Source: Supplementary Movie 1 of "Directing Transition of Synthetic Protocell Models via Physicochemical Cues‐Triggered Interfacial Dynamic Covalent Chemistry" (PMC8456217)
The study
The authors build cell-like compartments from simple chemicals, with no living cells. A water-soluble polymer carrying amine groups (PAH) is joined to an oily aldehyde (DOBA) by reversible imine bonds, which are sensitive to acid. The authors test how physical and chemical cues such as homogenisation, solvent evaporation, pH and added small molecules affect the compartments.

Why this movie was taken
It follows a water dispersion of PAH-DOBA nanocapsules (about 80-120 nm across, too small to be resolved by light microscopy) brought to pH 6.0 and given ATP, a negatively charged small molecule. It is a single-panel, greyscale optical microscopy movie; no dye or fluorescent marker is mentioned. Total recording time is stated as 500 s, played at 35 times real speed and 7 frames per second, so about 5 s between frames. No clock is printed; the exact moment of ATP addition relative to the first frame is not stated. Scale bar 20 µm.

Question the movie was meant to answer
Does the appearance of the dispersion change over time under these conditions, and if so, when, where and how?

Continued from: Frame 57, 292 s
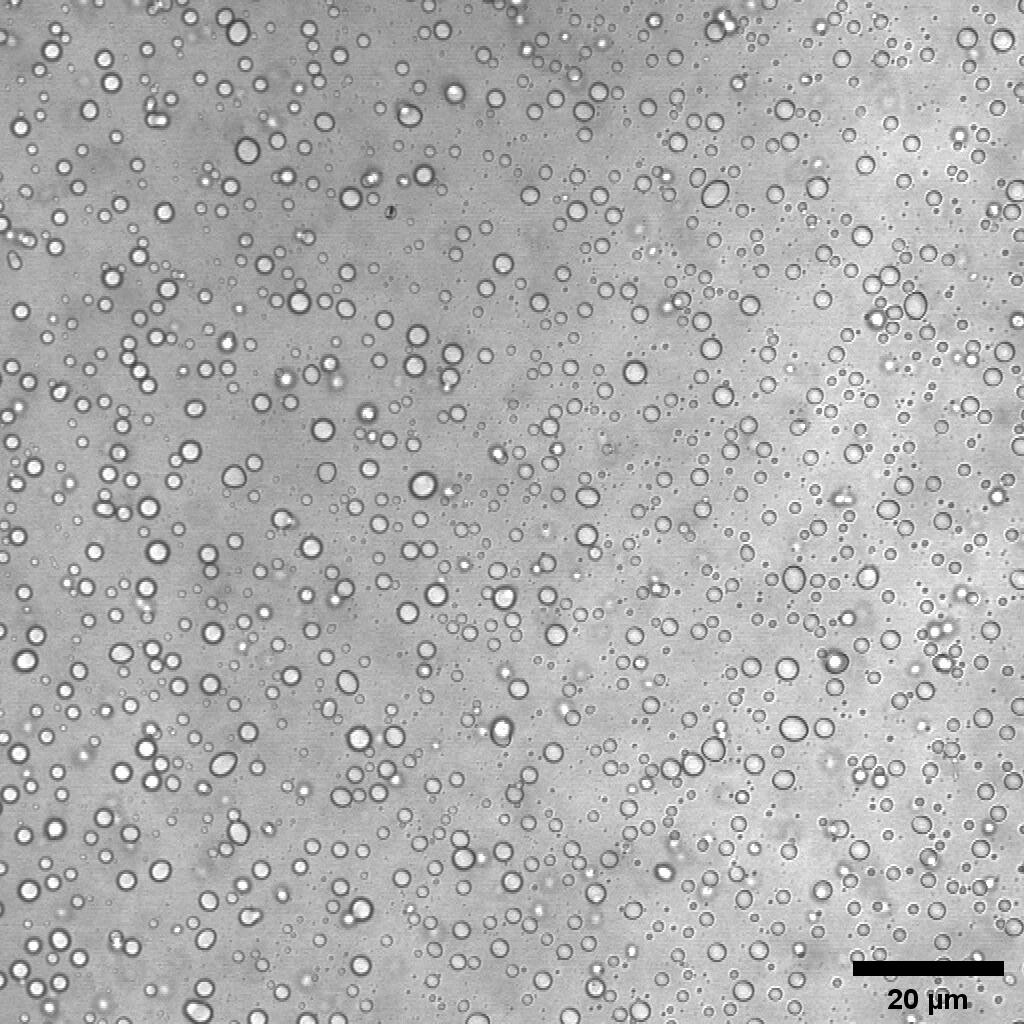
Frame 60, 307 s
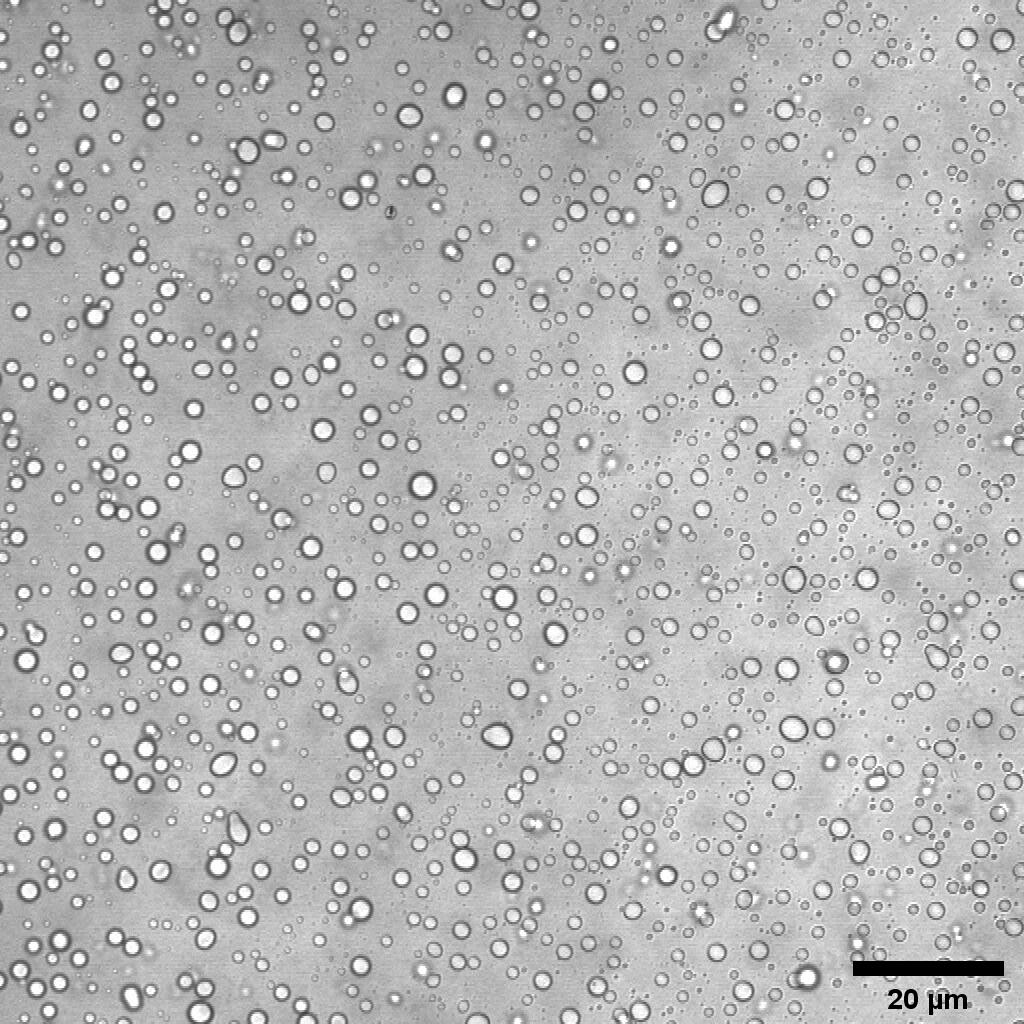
The polymer-ATP droplets keep coarsening because suspended droplets still land on attached ones and fuse with them. A bright, blurred arrival over one attached droplet at 292 s gives way to a droplet with a side bulge by 302 s, then to a single oval about 4 µm long by 307 s. Elsewhere, newly joined bodies are teardrop-shaped or elongated at 307 s, and an older oval lengthens, apparently as another droplet joins it, so interfacial tension has not yet rounded them.

Relaxation is still uneven. One oval of about 3 µm becomes nearly round by 302 s, so the condensed phase evidently remains fluid, while the two largest older ovals nearby barely change. This contrast in one small region supports local pinning on the glass over a general stiffening of the droplets with age.

The close trio also stays distinct. Fresh blurred droplets still come into focus across the field, so the suspended supply is not exhausted after five minutes, and untouched droplets scarcely grow.

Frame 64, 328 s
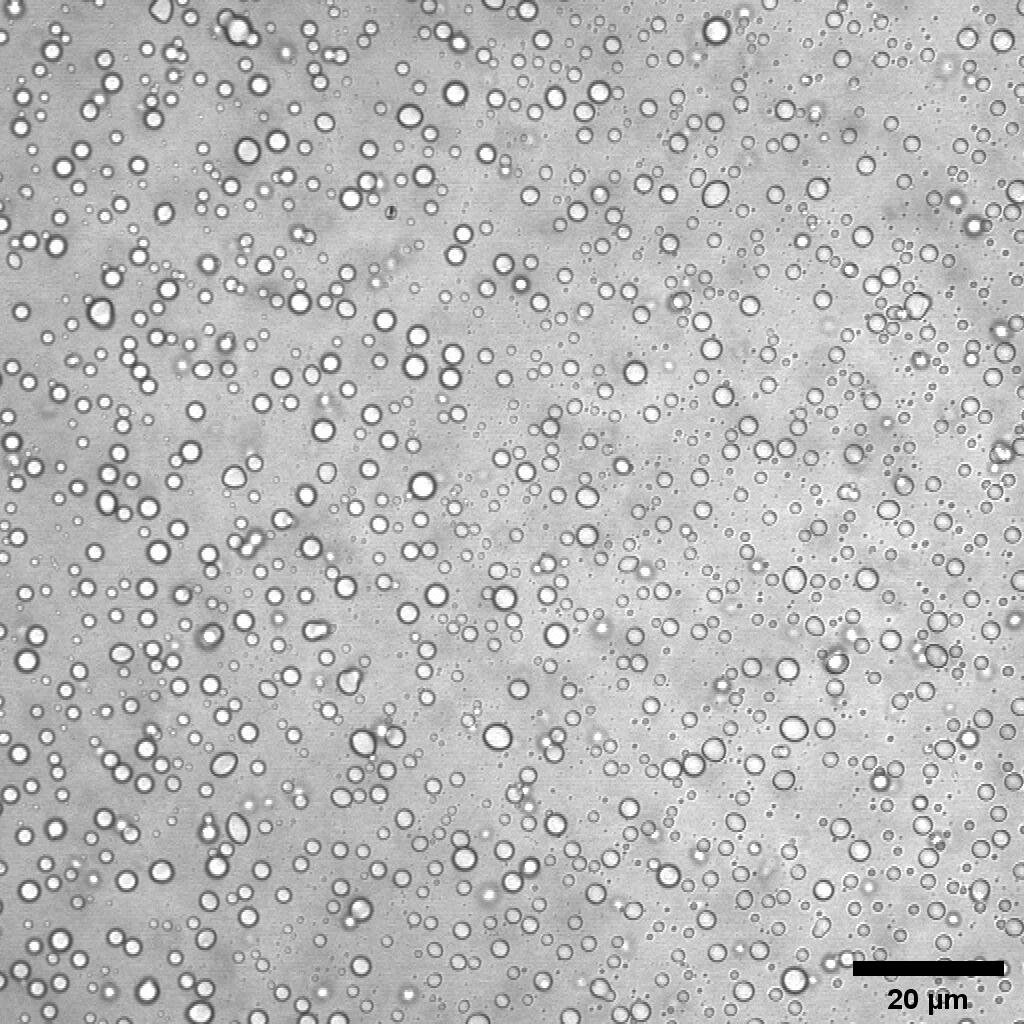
Landing and coalescence still drive coarsening of the polymer-ATP droplets, and even large bodies can relax quickly. The bright arrival lying over an attached droplet at 307 s has merged into one nearly round droplet of about 3.3 µm by 318-323 s. The 4 µm oval formed at 307 s is also rounder by 328 s, as are several smaller teardrops and ovals. The slow rounding I noted earlier is therefore not a general property of large or aged droplets; older ovals that barely change nearby are probably pinned locally on the glass.

Landing close by still does not ensure fusion. One blurred droplet drifts about 1.5 µm toward an attached one, comes into focus beside it by 323 s, and stays distinct, probably because a water gap remains. The close trio also persists. Elsewhere, a small arrival approaches a large oval from 318 s and distorts its outline by 328 s, either fusing or overlapping. Suspended droplets keep arriving, and untouched ones hardly change.

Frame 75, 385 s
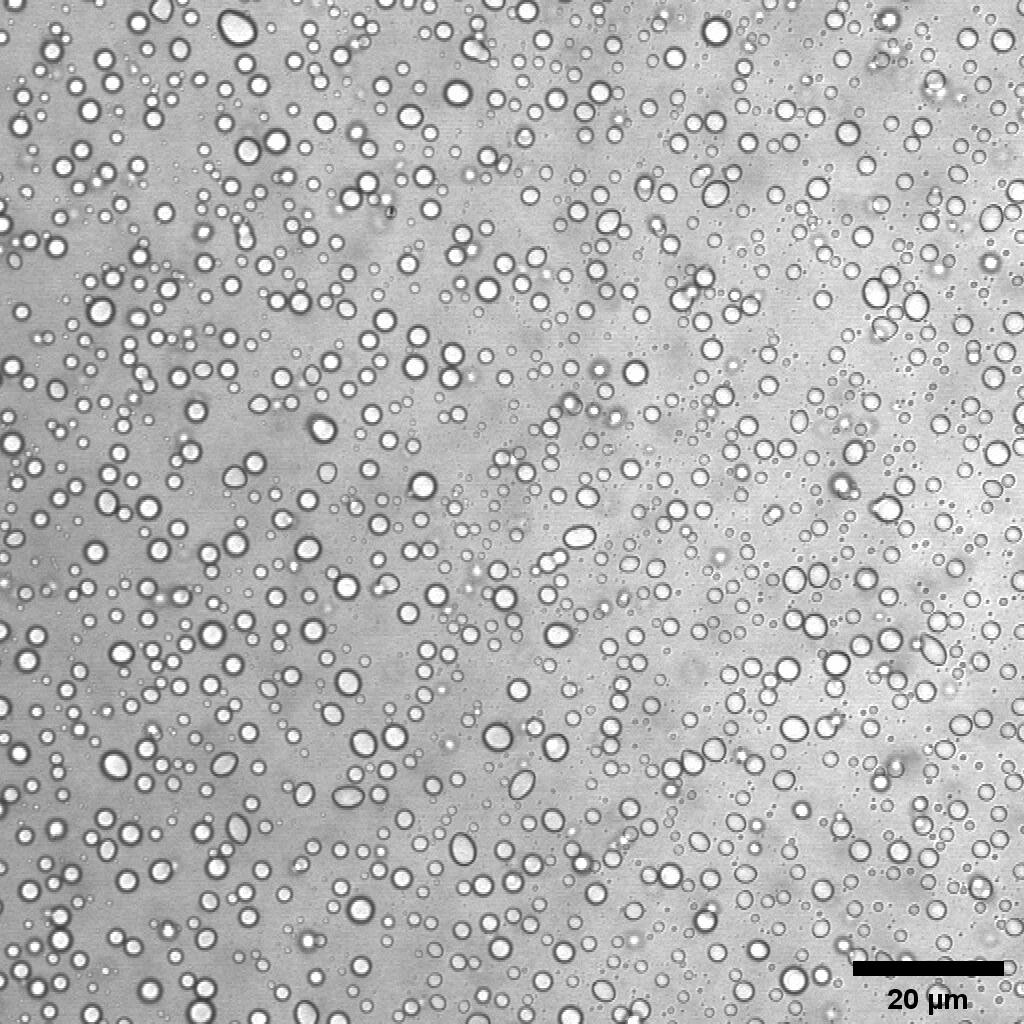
Landing and coalescence keep coarsening the polymer-ATP droplets, and the largest merged body is now an oval about 5 µm long. It forms by 339 s from the part-merged body seen at 328 s, yet remains oval at 385 s, so pinning on the glass probably outweighs interfacial tension there.

Other droplets still flow freely. Several blurred ones settle around an attached droplet by 354 s, form a short rod by 365 s and are nearly round by 375 s; by 385 s the droplet has a pointed flank, probably from another small partner joining. Close by, an arrival over a cluster at 365 s is followed by an oval of about 4 µm at 375 s, which stays oval.

Ovals look more common now, suggesting that merging, as neighbours grow and crowd together, outpaces rounding in places. Untouched droplets, including large ones, keep their size, many submicrometre droplets survive, and arrivals continue after six minutes, so collision still dominates growth.

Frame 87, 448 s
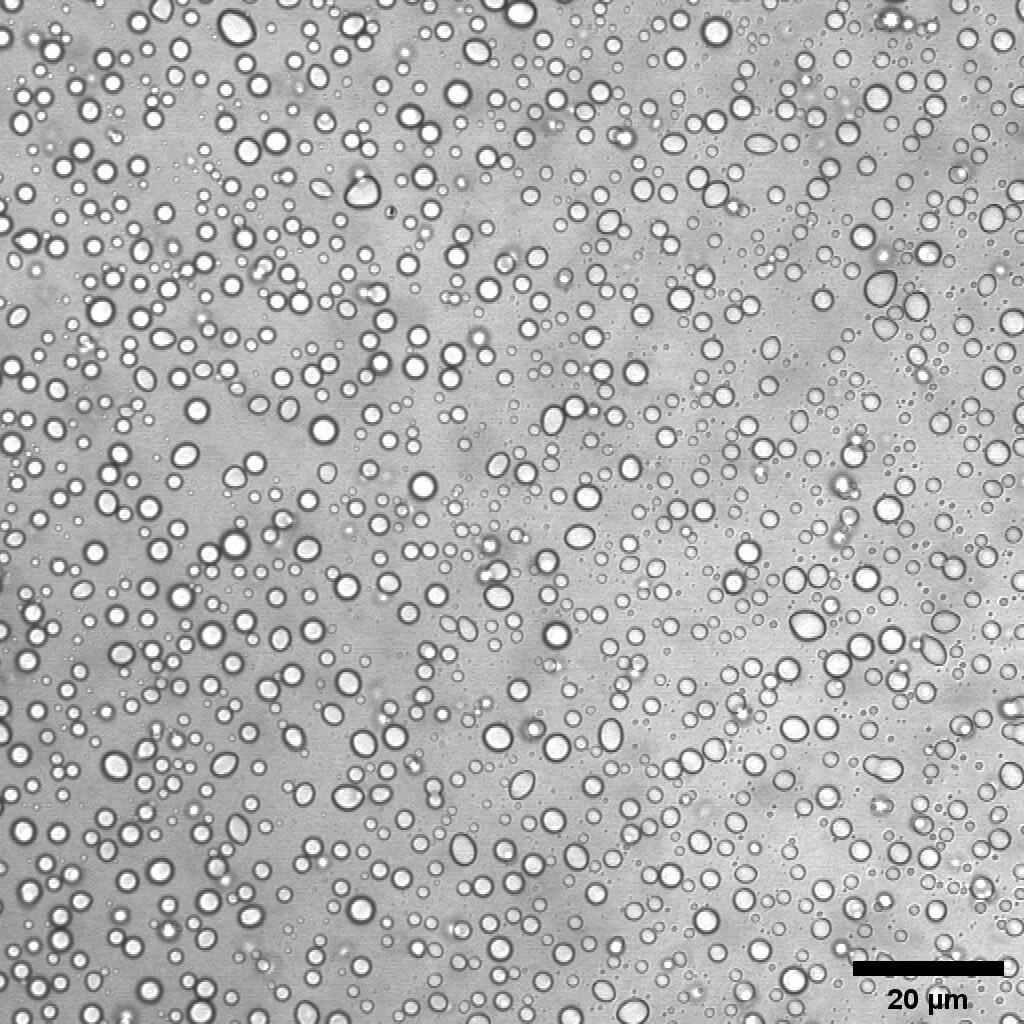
Landing and coalescence keep coarsening the polymer-ATP droplets, and merging of long-settled neighbours with one another has become a common route: about twenty such mergers occur between 385 and 448 s, over half soon after an arrival swells one partner or bridges the gap. One attached oval of about 3.5 µm forms an irregular body with the small round droplet beside it by 406 s, then a single pear shape about 5 µm long by 417 s that shortens slowly and is egg-shaped by 448 s. Its other two near neighbours stay distinct. Elsewhere a droplet that has just grown from arrivals joins first one settled neighbour, then a second, and the three form a rounded triangle, still not round at 448 s. A rod of several droplets appearing by 427 s smooths only into a spindle.

Other bodies relax fully: the droplet with a pointed flank is round by 396 s, supporting the idea that a small partner was joining, and an older oval of about 3.5 µm is round by 448 s. The condensed phase therefore remains fluid, and local pinning on the glass probably explains the shapes that persist, including the unchanged 5 µm oval.

Blurred droplets still arrive after seven minutes, while most untouched ones, including submicrometre droplets, scarcely change, so coarsening has not reached an end point.

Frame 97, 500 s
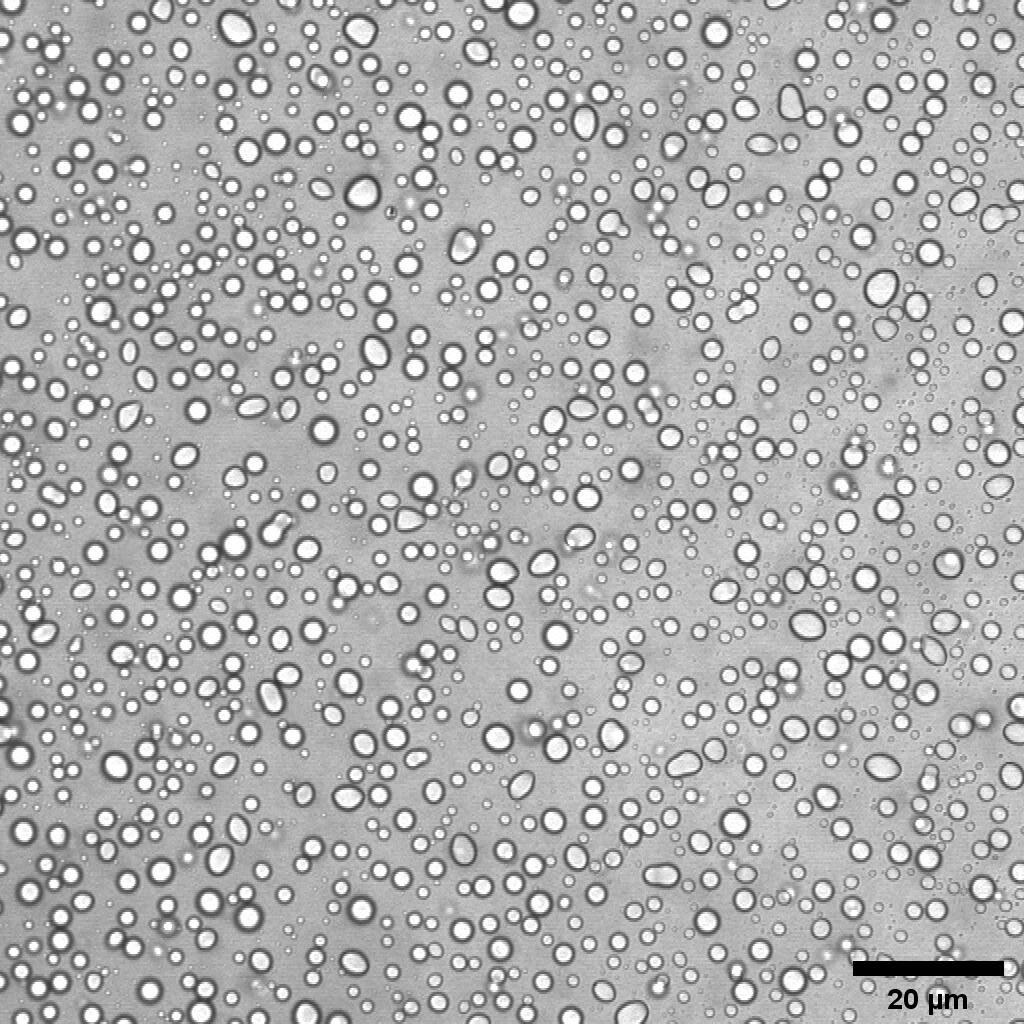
The polymer-ATP droplets are still coarsening when the recording ends, with no sign of an end point. Arrivals from the liquid still drive much of it: several bodies crowd together by 474 s, form one oval by 484 s and are a nearly round droplet of about 3.5 µm by 500 s. Long-settled neighbours join about as often as in the previous minute, roughly twenty times between 448 and 500 s. One pair of about 2 µm droplets, side by side since 146 s, fuses only at 484 s, with no arrival seen to trigger it. Another pair that was distinct at 448 s becomes one elongated body by 500 s, after a bright arrival appears over it.

The condensed phase remains liquid. The rounded triangle has relaxed almost to a round droplet and the former pear is now a smooth oval, but both took in arrivals meanwhile, so added liquid may have helped free their edges from the glass; the spindle and several ovals still persist.

Within 500 s an almost featureless dispersion has become a crowded layer of liquid droplets, mostly 1-3 µm across, the largest merged bodies reaching 4-5 µm. Part of their bolder, bright-centred look comes from slow focus change, not growth. ATP-driven coacervation fits this best, but whether the nanocapsules merged intact or first came apart in acid remains unresolved.

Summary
PAH, a polyamine carrying oily DOBA tails on acid-sensitive imine bonds, forms capsules too small to resolve. At pH 6.0 some imines probably hydrolyse, freeing charged amines, and ATP probably bridges these amines so that the polymer condenses into coacervate droplets. The movie shows the droplets but not this chemistry. The dispersion is nearly featureless at 0-10 s, becomes granular throughout by 16 s and holds hundreds of roughly 1 µm droplets by 52 s. Droplets then come into focus at the glass from the liquid, probably by sinking, and reach 1.5-2 µm by 83 s. From 104-115 s, touching droplets visibly fuse and round up, so they are liquid. Landing and coalescence enlarge them to about 3 µm by 203 s, nearly 4 µm by 292 s and 5 µm by 385 s, while untouched droplets barely grow. In the last two minutes long-settled neighbours also fuse with each other often. Some merged bodies round within 5-10 s; others stay oval for minutes. At 500 s a crowded layer of droplets is still coarsening.

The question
Yes, the dispersion changes, and the movie shows clearly when, where and how it looks different. Droplets emerge almost everywhere between about 10 and 52 s, with no front spreading from one site. The dark and bright zones that later cross the field are not such a front: attached droplets stay put beneath them. Droplets collect at the glass and coarsen by fusing until the end; compare 0, 83, 167, 292 and 500 s, with fusion clearest at 104-115 s. The cause is answered only partly. Coacervation with ATP fits best, but there is no ATP-free or other-pH control, no label and no known addition time. Whether capsules merged intact or came apart first, and whether the droplets are hollow, remains open.

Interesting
1. Rounding is uneven: some merged bodies relax within seconds while similar neighbours stay oval for minutes. Local pinning on the glass is likely (moderate confidence); a DOBA-rich surface skin is possible. Repeating the experiment on PEG-coated glass, or imaging fusion in suspension, would separate these.

2. Close neighbours can stay separate for minutes, then fuse quickly: one pair sits side by side from about 130 to 286 s and another from 146 to 479 s, and each then joins within about 10 s. Many such waits end when an arrival swells one droplet or bridges the gap, but these two ended with no clear trigger, so slow drainage of a water film, delayed by charge or surface-active polymer, could set the wait (low to moderate confidence, since contact is hard to judge in one focal plane). Confocal imaging and optical-tweezer contacts at different salt and ATP levels would test this.

3. Many submicrometre droplets survive for minutes beside much larger ones, and isolated droplets change by less than about 0.1 µm over 100 s until late in the movie, when a slight apparent widening coincides with a change of focus. Exchange of polymer through the water therefore seems slow, so little ripening occurs (fairly confident, though the smallest droplets become hard to follow as focus shifts). In other work, ATP droplets with a cationic protein also settle, merge in steps and show no measurable Ostwald ripening, which was attributed to the electrostatic and entropic cost of moving charged material between droplets [PMC8217494]. Tracking individual droplets for hours and measuring exchange of labelled PAH by photobleaching would test it here.

